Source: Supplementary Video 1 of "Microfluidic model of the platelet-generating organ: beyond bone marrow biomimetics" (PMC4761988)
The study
The authors perfuse human megakaryocytes (MKs, the large cells that give rise to platelets), cultured 12-14 days from umbilical cord blood cells, through PDMS microchannels filled with pillars coated with von Willebrand factor (VWF), and study how the cells behave under flow and shear.

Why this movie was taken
It follows individual MKs at pillars, seen from above in unlabelled greyscale microscopy with no fluorescent marker. The pillars are the regularly spaced round objects, in a lattice tilted 10° to the channel; cells may sit on or beside them. There are two parts, one after the other, with title text on black: a high-speed camera recording, then a time-lapse whose cell of interest is at the second pillar from the left. Playback speed therefore differs greatly between parts. The white arrow under the clock points right and should mark mean flow. The last frame reads 00:18:44, probably h:min:s. The scale bar is probably 20 µm, as in the companion videos and figure; its caption is cut off here.

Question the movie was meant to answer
What happens to a flowing MK when it meets a VWF-coated pillar, and do its position and shape change over the following minutes?

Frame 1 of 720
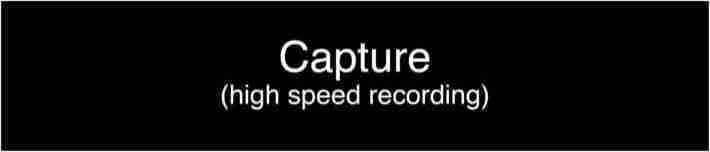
Mature human megakaryocytes, grown for 12-14 days from cord blood progenitors, are about to be carried by flow through a lattice of pillars coated with von Willebrand factor. In the body, megakaryocytes sit against marrow sinusoids and push proplatelets into the blood, where shear helps elongate and break them into platelets; some whole cells also enter the circulation and can lodge in the lung. The pillars offer flowing cells a comparable anchorage under shear. From work on platelets, the likely tether is GPIb-IX-V, whose GPIbα subunit binds the VWF A1 domain with fast on and off rates, so it can slow a moving cell within milliseconds but tends to let it roll or slide. Firmer arrest usually needs integrin αIIbβ3 and a cytoskeleton able to bear the load. The experiment therefore asks whether a megakaryocyte that meets a pillar bounces off, slides or holds, and then whether sustained drag moves or reshapes it over minutes.

No cell is in view yet: the title card announces only "Capture" by high-speed recording, which suits a contact too brief for time-lapse. The state of the cells, and whether any adheres, remains to be seen.

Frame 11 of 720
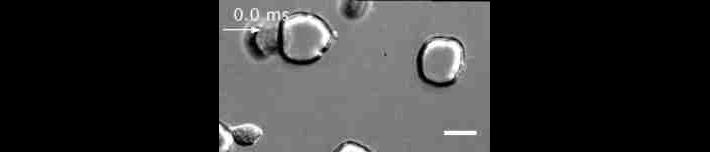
The recording opens at 0.0 ms with megakaryocytes already among the pillars, in two different mechanical situations. One grainy, rounded cell lies against the upstream face of the upper pillar, where oncoming flow would press it onto the VWF. It looks blurred, so it may sit at another depth, and a single frame cannot tell whether it is arriving or already held. A second cell sits on the downstream side of the lower-left pillar and narrows toward it. That shape fits a cell anchored at a small patch while drag pulls its body downstream, probably through GPIbα–VWF bonds, though a cell merely passing could look similar.

A third, blurred body lies near the upper edge, clear of any visible pillar, and could be a cell in transit. The right-hand pillar carries no obvious whole cell, only small material on its downstream side, leaving most of its surface available for capture. No capture has been shown yet.

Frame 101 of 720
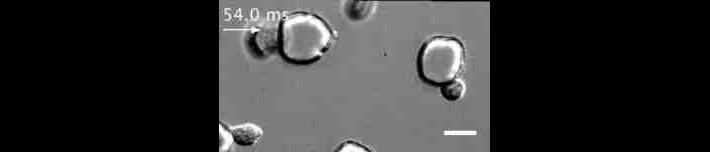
A flowing megakaryocyte has met the right-hand pillar, and adhesion stops it within about 6 ms of contact. The cell enters at 15.6 ms, sweeps past below the upper pillar at roughly 20 mm/s, slows to about 10 mm/s as it nears the next pillar, and touches that pillar's upstream lower flank by 24.0 ms. It then follows the surface round toward the downstream side, falling from about 9 mm/s to under 1 mm/s by 30.0 ms, and creeps only about 3 µm more by 54.0 ms.

Slowing before contact is probably hydrodynamic, as flow divides ahead of the pillar. The later braking, while the cell still projects into the flow, fits fast GPIbα–VWF bonds that break and re-form until enough of them balance the drag; in other work, human megakaryocytes need VWF and GPIb to adhere and translocate at high shear (PMC3667798). Integrin reinforcement is probably too slow to explain it. The cell stays round, so no lasting stretch is visible yet.

The blurred body near the upper edge creeps downstream by nearly 3 µm in the same 54 ms. That is hundreds of times slower than the flowing cell, so it is probably rolling or sliding on a surface rather than in free transit. The cells at the other two pillars hold.

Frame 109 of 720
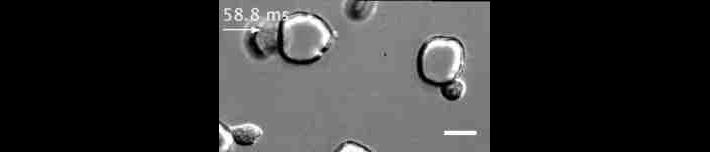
The newly captured megakaryocyte is holding its place: between 54.0 and 58.8 ms it neither slides visibly further around the right-hand pillar nor changes its rounded shape. At its approach speed of about 20 mm/s, a free cell would have travelled roughly 100 µm in this time. Much of its body also projects sideways beyond the pillar, where passing fluid should still pull on it, so shelter behind the pillar alone is an unlikely explanation and a load-bearing attachment is more probable.

About 35 ms have passed since the cell first touched the pillar, so several GPIbα–VWF bonds are probably sharing the drag, with broken ones replaced before the cell can slip. The movie cannot show the bonds, and creep well below a micrometre would go unnoticed, so this is arrest on the millisecond scale, not proof of firm adhesion. The cells held at the other two pillars are also unchanged, and any slow remodelling of the cell body would need a longer recording.

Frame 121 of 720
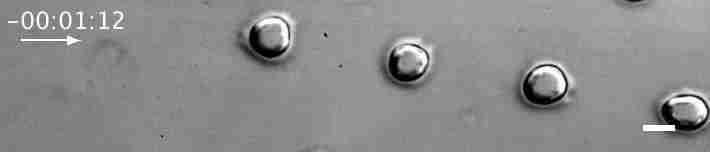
The pillars are still waiting for a megakaryocyte: this second experiment starts in a new field, so the cell arrested in the high-speed recording is no longer being followed. None of the four pillars carries an obvious whole cell. The second from the left, where the cell of interest should appear, looks bare, and the third has only a little material on its downstream side. The clock reads −00:01:12, so zero probably marks the coming capture, and this frame gives the baseline for judging any later shape change.

The title announces "Capture & elongation", but neither has been shown here yet. Over minutes, unlike milliseconds, a held cell has time to engage αIIbβ3, rearrange its actin and spectrin-supported membrane, and slide microtubules, which in other work drives proplatelet extension. Elongation could therefore be passive stretching by drag, active remodelling, or both. Its pace and whether it continues steadily should help, though unlabelled images cannot fully separate them.

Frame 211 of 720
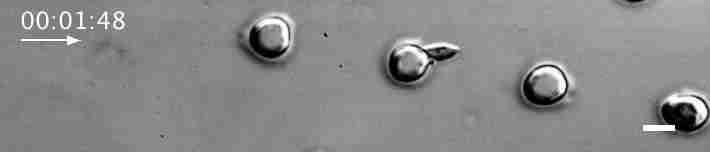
A megakaryocyte has been captured by the second pillar and drawn out into a spindle. An earlier visitor hung from the pillar's downstream side at −00:00:20 and was gone 4 s later. The cell that stays touches the upper downstream flank at 00:00:00 and by 00:00:04 has moved round to hang from the downstream side, a translocation like the one in the high-speed recording. It then lengthens from about 14 µm at 00:00:16 to about 20 µm by 00:01:10, becoming slimmer, with one tapered end held at the pillar and the free end pointing downstream; after that its length barely changes.

The attachment stays put while the body stretches, so the adhesion there, probably GPIbα–VWF bonds perhaps now joined by αIIbβ3, outlasts the millisecond arrest seen earlier. Narrowing during lengthening suggests the cell is redistributing existing volume, with its folded demarcation membranes probably supplying surface. A quick stretch, about 7 µm/min, that then levels off fits a viscoelastic cortex taking up the drag load, but microtubule sliding could contribute; this is not yet a proplatelet.

A dark, grainy body, probably another megakaryocyte, also settles on the fourth pillar by 00:01:12 and remains there.

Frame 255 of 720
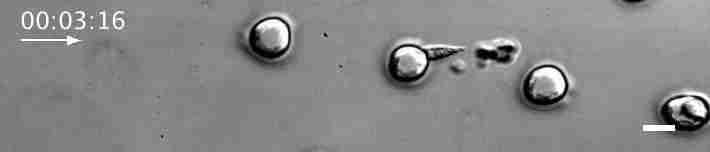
The captured megakaryocyte stays anchored to the second pillar, and its elongation has nearly stalled. It gains only about 2 µm in 88 s, continuing the levelling-off that began near 00:01:10, while its free end thins to a fine point. Stalling under presumably steady flow fits a viscoelastic body whose cortex and microtubules carry more load as it stretches, and whose slimmer profile catches less drag. A steadily working microtubule motor would not obviously stall this way, though active remodelling is not excluded.

Contact with VWF does not guarantee lasting capture. A body against the second pillar at 00:02:00 is gone 4 s later, and rounded cells hang behind the third pillar at 00:02:04, 00:02:16 and 00:02:36, each only briefly. Probably too few bonds formed there before drag broke them.

The irregular clump beyond the spindle's tip at 00:03:16 is probably passing material, not shed platelets: a gap separates them, the spindle has not shortened, and dark material that lay on the second pillar at 00:03:08-00:03:12 has just gone. The body on the fourth pillar has changed outline and may have rearranged or lost material.

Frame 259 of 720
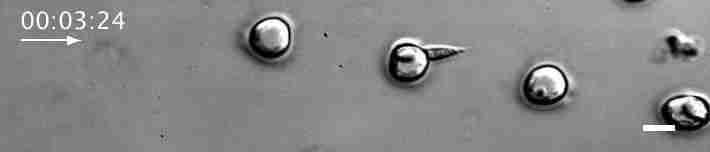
The anchored megakaryocyte keeps its grip and its spindle shape over these 8 s, with no change in length beyond measurement noise, while other material comes and goes around it. A second, rounded grainy body, about 12 µm across, lies beside it against the second pillar at 00:03:20 and is gone by 00:03:24. As with the earlier brief contacts, too few bonds probably formed to withstand drag, or the cell only brushed past. The spindle outlasts this close encounter, which supports a sturdier attachment.

The irregular clump appears to travel downstream past the third pillar toward the fourth, confirming that it was not fixed. If it is the same clump, it moves at roughly 15 µm/s, which suggests dragging or rolling along a channel wall, although different clumps could have been caught in successive frames. Dark material also appears on the second and third pillars; the third's spot persists for two frames, but its identity is unclear.

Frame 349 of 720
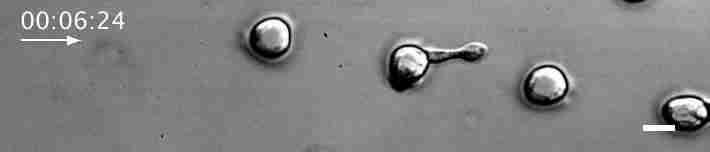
The anchored megakaryocyte has resumed elongating while other cells land on it and use its spindle as a surface. It stays near 25 µm, gaining 2-3 µm at most, until about 00:04:24, then lengthens by roughly 5-6 µm/min to about 37 µm at 00:06:24. A simple viscoelastic slowdown does not predict this renewed stretch. Drag may have risen, the cortex may have yielded further, or microtubule sliding may have begun.

Three rounded, grainy cells lie along the spindle at 00:05:04; one remains on its flank from 00:05:08. Another joins it from the pillar at 00:05:36 and is gone by 00:05:56. The cell that stays then slides outward, reaching the free end by 00:06:24, so the swollen tip seen there is a passenger and not the megakaryocyte's own cytoplasm or nucleus. Such slow sliding under flow implies bonds that break and re-form, probably to VWF or adhesive receptors on the spindle's surface. Lengthening began before these cells arrived, so their drag need not have caused it, though it may add to it. No release is visible.

Another dark body, probably a cell, has held on the same pillar's lower upstream flank since 00:03:48, so this capture lasts.

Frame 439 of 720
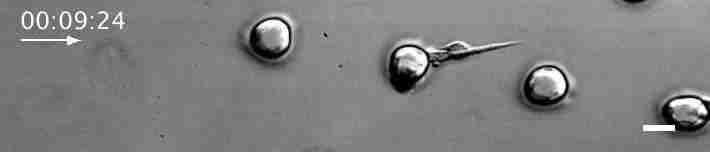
The anchored megakaryocyte keeps yielding and is now a long taper: from about 37 µm it reaches roughly 41 µm by 00:06:56 and 58 µm by 00:09:24, averaging about 7 µm/min. The passenger cell at its free end detaches between 00:06:36 and 00:06:40, leaving a thin point and no loss of shaft length. Elongation continues without it, so its extra drag is not required; sustained drag plus microtubule sliding remain possible.

A second passenger lands rounded on the pillar's upper flank at 00:07:24 and creeps downstream onto the shaft, about 24 µm in two minutes, flattening and lengthening as it goes. Such slow travel under flow implies bonds that repeatedly break and re-form, and its flattening shows that drag is deforming this cell too.

Two larger grainy cells also lodge below the shaft beside the pillar from about 00:07:48 and are gone by 00:08:20, without dislodging it. Bodies that touch the first pillar stay for up to about 50 s, and those on the third pillar leave within seconds, so lasting capture remains selective.

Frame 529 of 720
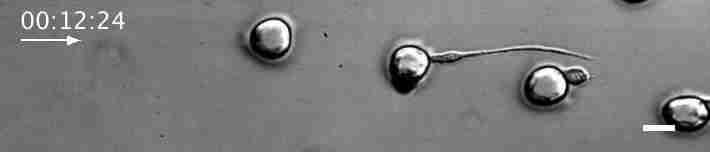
The anchored megakaryocyte is stretching faster, from about 58 to 105 µm by 00:12:24, roughly 15 µm/min or twice its earlier pace. Growth scales roughly with length, which fits a longer shaft collecting more drag and yielding under the extra tension. Static proplatelets usually extend at about 1 µm/min, so microtubule sliding alone probably cannot explain this, though it may assist. The shaft is now thin and proplatelet-like, while a thicker segment at the pillar probably supplies cytoplasm and membrane. No release is visible.

The second passenger cell is gone from the shaft by 00:09:28. Another, about 16 µm across, lands on the pillar at 00:11:12, passes onto the shaft within 4 s and slides about 25 µm along it by 00:11:56 before it is gone, leaving the shaft intact. Elongation continues without such riders.

The third pillar captures another cell at 00:09:56. It creeps round from the upper flank to the downstream side in about a minute, far more slowly than the millisecond slide of the high-speed recording, and by 00:12:24 has drawn out into a short taper with a fine filament at its free end.

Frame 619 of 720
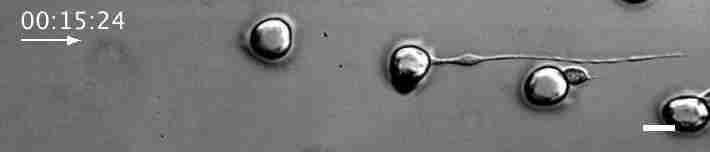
The anchored megakaryocyte keeps spinning itself into a thread, from about 105 to 160 µm in three minutes, or nearly 19 µm/min. Its fractional stretch rate falls from roughly 20% to 14% per minute, so growth is no longer quite proportional to length. The remaining cell body, a thick segment that probably holds the nucleus, shifts from about 13 to 22 µm from the pillar, leaving a thinner neck behind it. Drag is therefore drawing out the upstream side too, and that neck must bear the load of everything beyond it.

From about 00:14:40 the distal thread shows alternating thicker and thinner stretches that ride downstream with it at the pace of the tip. They move with the material, so they are probably the start of a beads-on-a-string form, as proplatelets take, rather than a fixed optical pattern. No break or release is visible.

An irregular body, probably another cell, clings beside the thick segment from 00:12:48 and edges downstream. Rounded cells sit on the pillar-side shaft from 00:13:56, and one slides over the segment and off by 00:15:20; the thread stays intact. The third pillar's cell keeps its short taper and fine filament without lengthening appreciably.

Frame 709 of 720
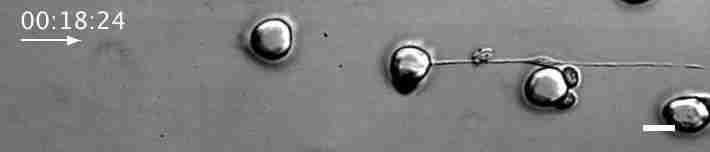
The anchored megakaryocyte now yields along its whole length. Its thickened segment, probably holding the nucleus, moves from about 22 to 71 µm from the pillar, leaving a long, uniform thread behind it. The distal thread reaches the field edge by 00:16:00, about 175 µm out. Its thick and thin stretches travel downstream at about 25 µm/min before 00:16:12 and at 13-38 µm/min after 00:17:12, faster than the segment, so the part beyond the segment is mostly still lengthening. The faint gaps near the visible end move with the cell, so they are probably thin links between beads; fragmentation is not shown, but loss of a piece outside the field cannot be excluded.

Between 00:16:12 and 00:16:16 the segment jumps about 15 µm and the distal beads probably about 30 µm. In the same 4 s the third pillar's first cell loses its taper and rounds up, and the beads then barely move until about 00:16:50. The rounded cell that had ridden beside the segment was gone by 00:16:00, so its drag is an unlikely cause. A disturbance of the flow, or a gap in the recording, would explain why both cells changed together.

The segment slows near the third pillar, possibly by touching its VWF. An irregular clump creeps along the thread from 00:17:16 without breaking it, and a second cell has stuck to the third pillar since 00:16:52.

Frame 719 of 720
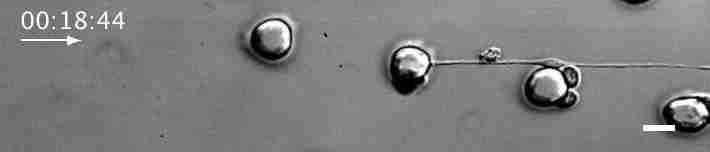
The anchored megakaryocyte is still paying out thread when the recording ends. Its thickened segment, probably nuclear, moves about 3 µm further from the second pillar in 20 s, while the thick and thin stretches beyond it move about 4-5 µm and pass out of the field, so the distal thread is still lengthening slightly and its true end is out of view. The irregular clump creeps another 5 µm or so along the thread without breaking it.

A rounded cell touches the first pillar at 00:18:28 but is absent 4 s before and after, while the two cells on the third pillar hold without elongating. Contact thus need not lead to retention, nor retention to elongation; bond number and each cell's maturity or cytoskeletal compliance probably decide.

Over roughly 18 min, one captured cell has gone from 14 µm to over 170 µm while keeping its anchorage. Drag probably dominates, perhaps with microtubule help. The long, beaded thread resembles a proplatelet, but platelet release is not shown.

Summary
Flowing megakaryocytes meet VWF on pillars, where bonds, probably GPIbα–VWF at first and perhaps αIIbβ3 later, resist drag. In the high-speed part, one cell travelling at about 20 mm/s touches a pillar by 24.0 ms, moves round it while braking to under 1 mm/s by 30.0 ms, creeps a few micrometres more and holds, still round, to 58.8 ms.

In the time-lapse, a different cell touches the second pillar at 00:00:00, swings to its downstream side within 4 s and is about 14 µm long at 00:00:16. It becomes a spindle of about 20 µm by 00:01:10, stays at 20-25 µm until about 00:04:24, then reaches 58 µm by 00:09:24, 105 µm by 00:12:24 and 160 µm by 00:15:24, and runs out of the field from 00:16:00. Its distal thread becomes beaded. Its thickened segment, probably nuclear, moves to over 70 µm from the pillar while the anchorage holds; about 15 µm of this comes in one abrupt step at 00:16:16. Sustained drag probably does most of the stretching, perhaps helped by microtubule sliding. Many other cells touch and leave, some after sliding along the thread, and no platelet release is shown.

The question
A megakaryocyte that meets a VWF-coated pillar can stop within milliseconds of contact, moving round to the downstream side before it holds. Over minutes, a held cell can stay anchored while its body moves downstream and stretches more than tenfold into a thread. The movie answers clearly for these individual cells: frames 101-109 show capture, and frames 211, 259, 349, 439, 529, 619 and 719 show elongation. It answers only partly for megakaryocytes in general, because the captured and elongating cells differ, only one elongates extensively, and others detach or stay round. Without uncoated pillars or blocked receptors, VWF dependence is not tested here, although other work found that human megakaryocytes need VWF and GPIb to adhere under high shear (PMC3667798). The thread's identity as a proplatelet is not tested in this movie either. Supplementary Video 3 appears to follow the same cell for longer: its thread is beaded at 20 min and later becomes a chain of beads, and the caption describes ruptures that release platelets and proplatelets.

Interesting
1. Retention does not ensure elongation. Cells on the third pillar hold for minutes. The first keeps a short taper with a fine filament for about four minutes, then rounds up within one 4 s interval, at 00:16:16, just as the long thread jumps downstream. The coincidence is firm; a flow disturbance or a gap in the recording is a likely cause. Why this cell never stretched far is uncertain: it may be less mature, stiffer or more sheltered from drag. A flow record, ploidy and CD42b staining would separate these.

2. The anchored cell lengthens at 15-19 µm/min in its middle phase, far above the roughly 1 µm/min of static proplatelets, and its thick segment later slides away from the pillar. Drag-driven yielding is likely, though a microtubule contribution is open. Stopping or stepping flow, inhibiting dynein or microtubules, and labelling tubulin and DNA would test this and whether the segment is nuclear.

3. Other cells or clumps creep along the thread without breaking it, for example at 00:05:56-00:06:36, 00:07:24-00:09:24, 00:11:16-00:11:56 and at the end. The thread may carry bound VWF or adhesive receptors. The sliding is firm, the adhesion mechanism a guess. VWF staining and blocking GPIbα or αIIbβ3 would test it.

